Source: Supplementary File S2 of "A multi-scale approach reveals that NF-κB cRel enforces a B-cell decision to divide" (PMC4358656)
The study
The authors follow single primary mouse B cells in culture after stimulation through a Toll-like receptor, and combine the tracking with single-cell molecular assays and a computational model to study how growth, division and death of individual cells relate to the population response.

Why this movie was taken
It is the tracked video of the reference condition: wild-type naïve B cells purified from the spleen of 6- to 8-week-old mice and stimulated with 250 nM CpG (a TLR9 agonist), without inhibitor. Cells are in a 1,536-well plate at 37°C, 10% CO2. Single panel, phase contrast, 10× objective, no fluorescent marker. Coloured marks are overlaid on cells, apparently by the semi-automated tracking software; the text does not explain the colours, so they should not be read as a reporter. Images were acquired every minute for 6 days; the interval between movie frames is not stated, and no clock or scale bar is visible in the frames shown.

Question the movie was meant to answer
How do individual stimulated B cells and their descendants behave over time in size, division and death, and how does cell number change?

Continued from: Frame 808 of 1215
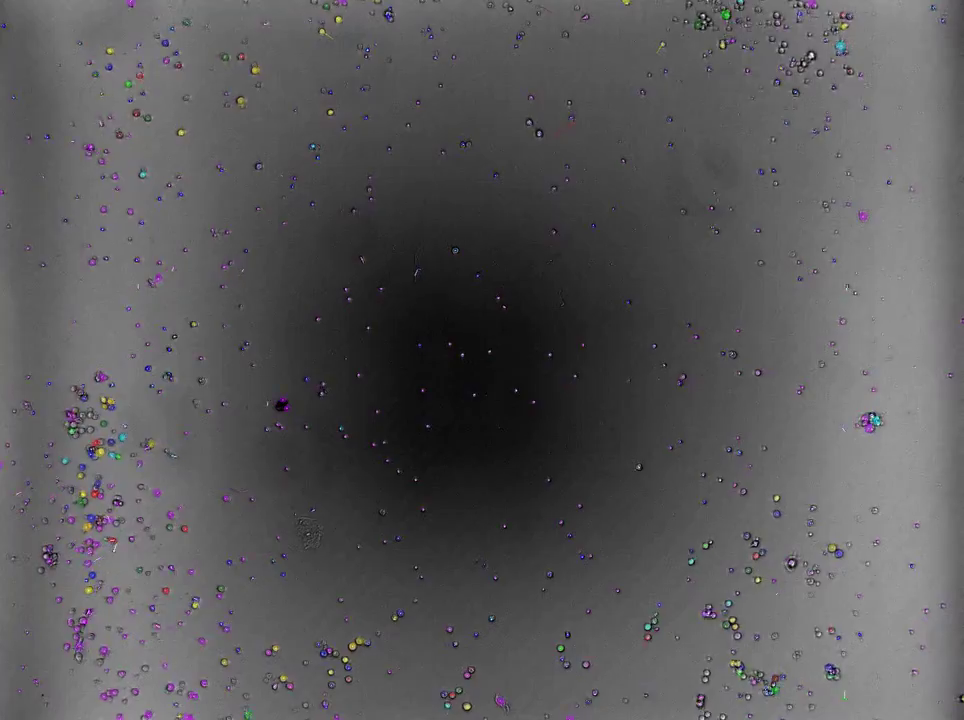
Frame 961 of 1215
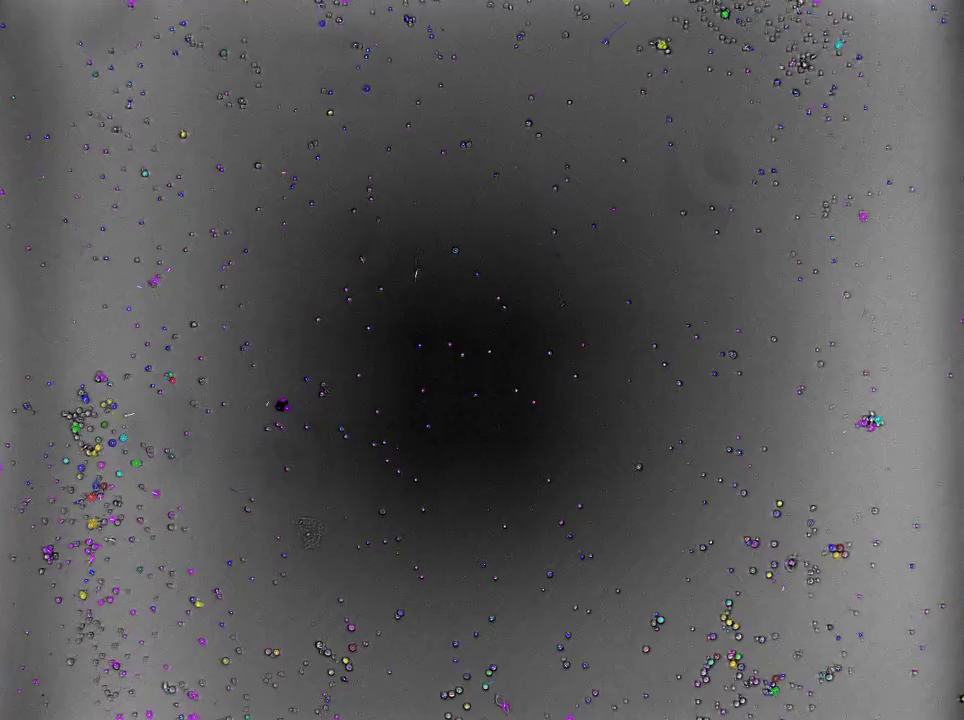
The activated B cells have probably passed their peak, with loss of blasts now outpacing their replacement. If the movie spans six days evenly, another 18 hours pass, reaching about 114 hours, and enlarged cells become fewer although the number of objects hardly changes. Along the left side most cells keep their places, and many in the lower part look smaller and more ragged by the end, as do many upper-right cells. Fewer overlaid marks exaggerate this shrinkage, but it fits apoptosis: Myc and survival proteins probably fall as the TLR9 response fades. With few phagocytes in a purified culture, corpses can persist, so counting objects overestimates living cells.

Division has not ended everywhere. In the lower right, two touching blasts both divide in place, one between frames 811 and 814 and the other between 826 and 829, about 98 hours in. The two events fall less than two hours apart, as expected if the blasts are sisters. The four daughters then stay together as a compact square for the rest of the interval without dividing again, although 16 hours is longer than the 7 to 10 hour cycles seen earlier, so this family has probably stopped. The right-edge clump and the resting-sized curved row stay put.

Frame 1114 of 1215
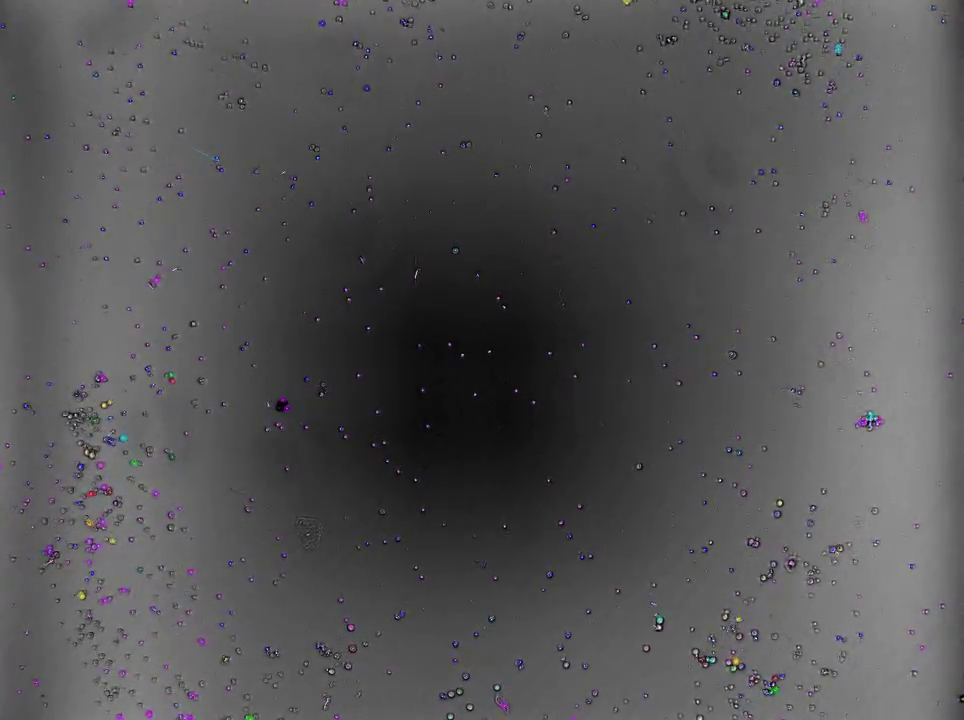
The B-cell population is now probably in its death-dominated phase: few blasts still behave as living cells, and I see no clear division or new group of progeny. If the movie spans six days evenly, this is about 132 hours. On the left side and at the upper right, most cells barely move over some 18 hours, and many look small, grainy or ragged. Lost overlay marks exaggerate the shrinkage, but it fits apoptosis as survival proteins such as Bcl-xL fall, with corpses left uncleared.

The lower right keeps the most round, enlarged cells, and some still shift. Even there, cells are being lost. In the compact group of four sisters or cousins, one member darkens and shrinks from about frame 1033, comes away as a small body by 1051, and the other three look smaller by 1111. Nearby, a smooth round blast becomes ragged and scattered between about 1069 and 1105. Both fit death without further division.

Near the well centre, resting-sized cells, including the curved row, hold almost exactly their positions. Their lasting stillness suggests many died without dividing: in other work non-growing B cells die (PMC12139899), and loss of BAFF signalling lowers Bcl-2 and Bcl-xL and increases apoptosis (PMC10391175).

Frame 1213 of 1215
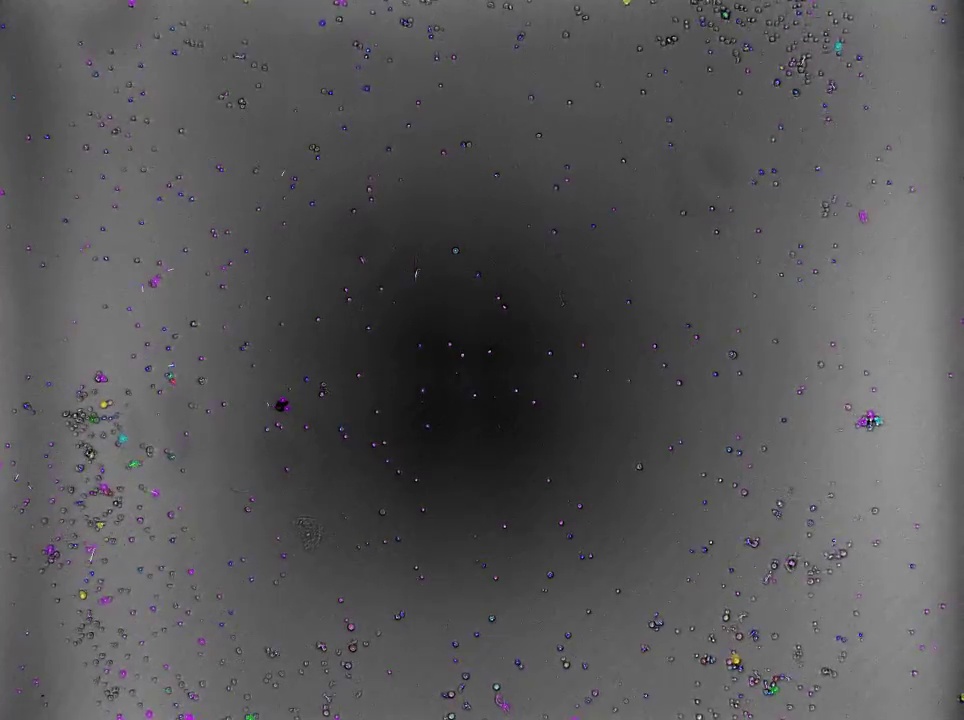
The B-cell response is now probably near its end, with the last active blasts in the lower right dying or stopping. If the movie spans six days evenly, this is about 144 hours. Several round, smooth cells there, including a pair on the inner edge of that group, look smaller and grainier by frame 1213. That fits apoptotic shrinkage and blebbing, although lost tracking marks exaggerate it. A few round cells remain and may be alive, but I see no clear division or new group of progeny.

The left side, upper right and well centre, including the curved row, hardly change over roughly 12 hours. Because so many cells have not resumed moving, the settling I noted near 96 hours probably already included many deaths.

Corpses persist without phagocytes, so the crowded wells still record the earlier expansion while living numbers fall. Probably a minority grew, divided a limited number of times and died, while many others died without growing.

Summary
CpG acts on B cells through TLR9. From other work, MyD88–NF-κB signalling and Myc then drive a G0 lymphocyte to build mass before it divides, while proteins such as Bcl-xL hold off death. Times assume the movie spans six days evenly.

For about 10 hours (frames 1–85) the B cells stayed small; a few crawled and most held still. By about 27–29 hours (frames 226–244) a minority had enlarged into blasts and the first of these divided. Their progeny then divided roughly every 7–10 hours, and enlarged cells rose to a peak at about 71–87 hours (frames 600–730). They formed motile clumps, so local crowding reflects migration as well as birth. Movement was commonest while blasts were multiplying and declined gradually after about 78 hours. Enlarged cells became fewer from then on, although one group of four was still born near 98 hours. By 144 hours (frame 1213) most former blasts looked smaller, grainy and still, probably dead or dying. Many cells never visibly grew. The population curve therefore probably reflects a few responding founders, their limited divisions and later death.

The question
The movie answers it for a few families and partly for the population. Size is clearest: cells start uniformly small (frames 1, 85), some become blasts (241, 547), and these later look smaller (1213), although changing overlays distort apparent size. Division can be followed in places. An upper-well blast divides at frames 346–349, 415–418, 475–478 and 562–565, gaps of about 8, 7 and 10 hours. A family starting beside the debris divides at about 241–244, 319–322 and 391–397.

Enlarged cells rise from roughly 30 near frame 241 to about 140 near 646 and fall to about 80 by the end. The total of visible objects still creeps upward, because corpses and fragments persist, so it does not report living number. Death is inferred from shrinkage, raggedness and stillness. Fates of the whole population still need the underlying tracks.

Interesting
First, some cells crawled long distances by frames 85–88, before visible growth, and one apparent crawler later enlarged. Early motility might mark responders. Confidence is low; comparing early track speed with later fate, with and without CpG, would test it.

Second, relatives seemed to keep time. Four neighbouring blasts in the lower well divided within about two hours (frames 598–613), and two touching blasts in the lower right divided less than two hours apart (811–829), after which their four daughters did not divide again. A clone may inherit both its cycle time and its stopping point. Confidence is high for the divisions and moderate for kinship; complete lineage trees would test it.

Third, blasts accumulated toward the well's edges, leaving very few at the centre, and slowed as their number peaked and fell. Moving neighbours rarely shared a direction and small cells beside them stayed put, so crawling and adhesion probably matter more than flow, though uneven seeding contributes. The slowing could mean fading TLR9 signalling, later generations, nutrient depletion or early death. I am confident of the pattern, not its cause. Blocking LFA-1 and adding inert beads would separate adhesion from drift, and re-adding CpG or fresh medium with a caspase dye would separate the reasons for slowing.

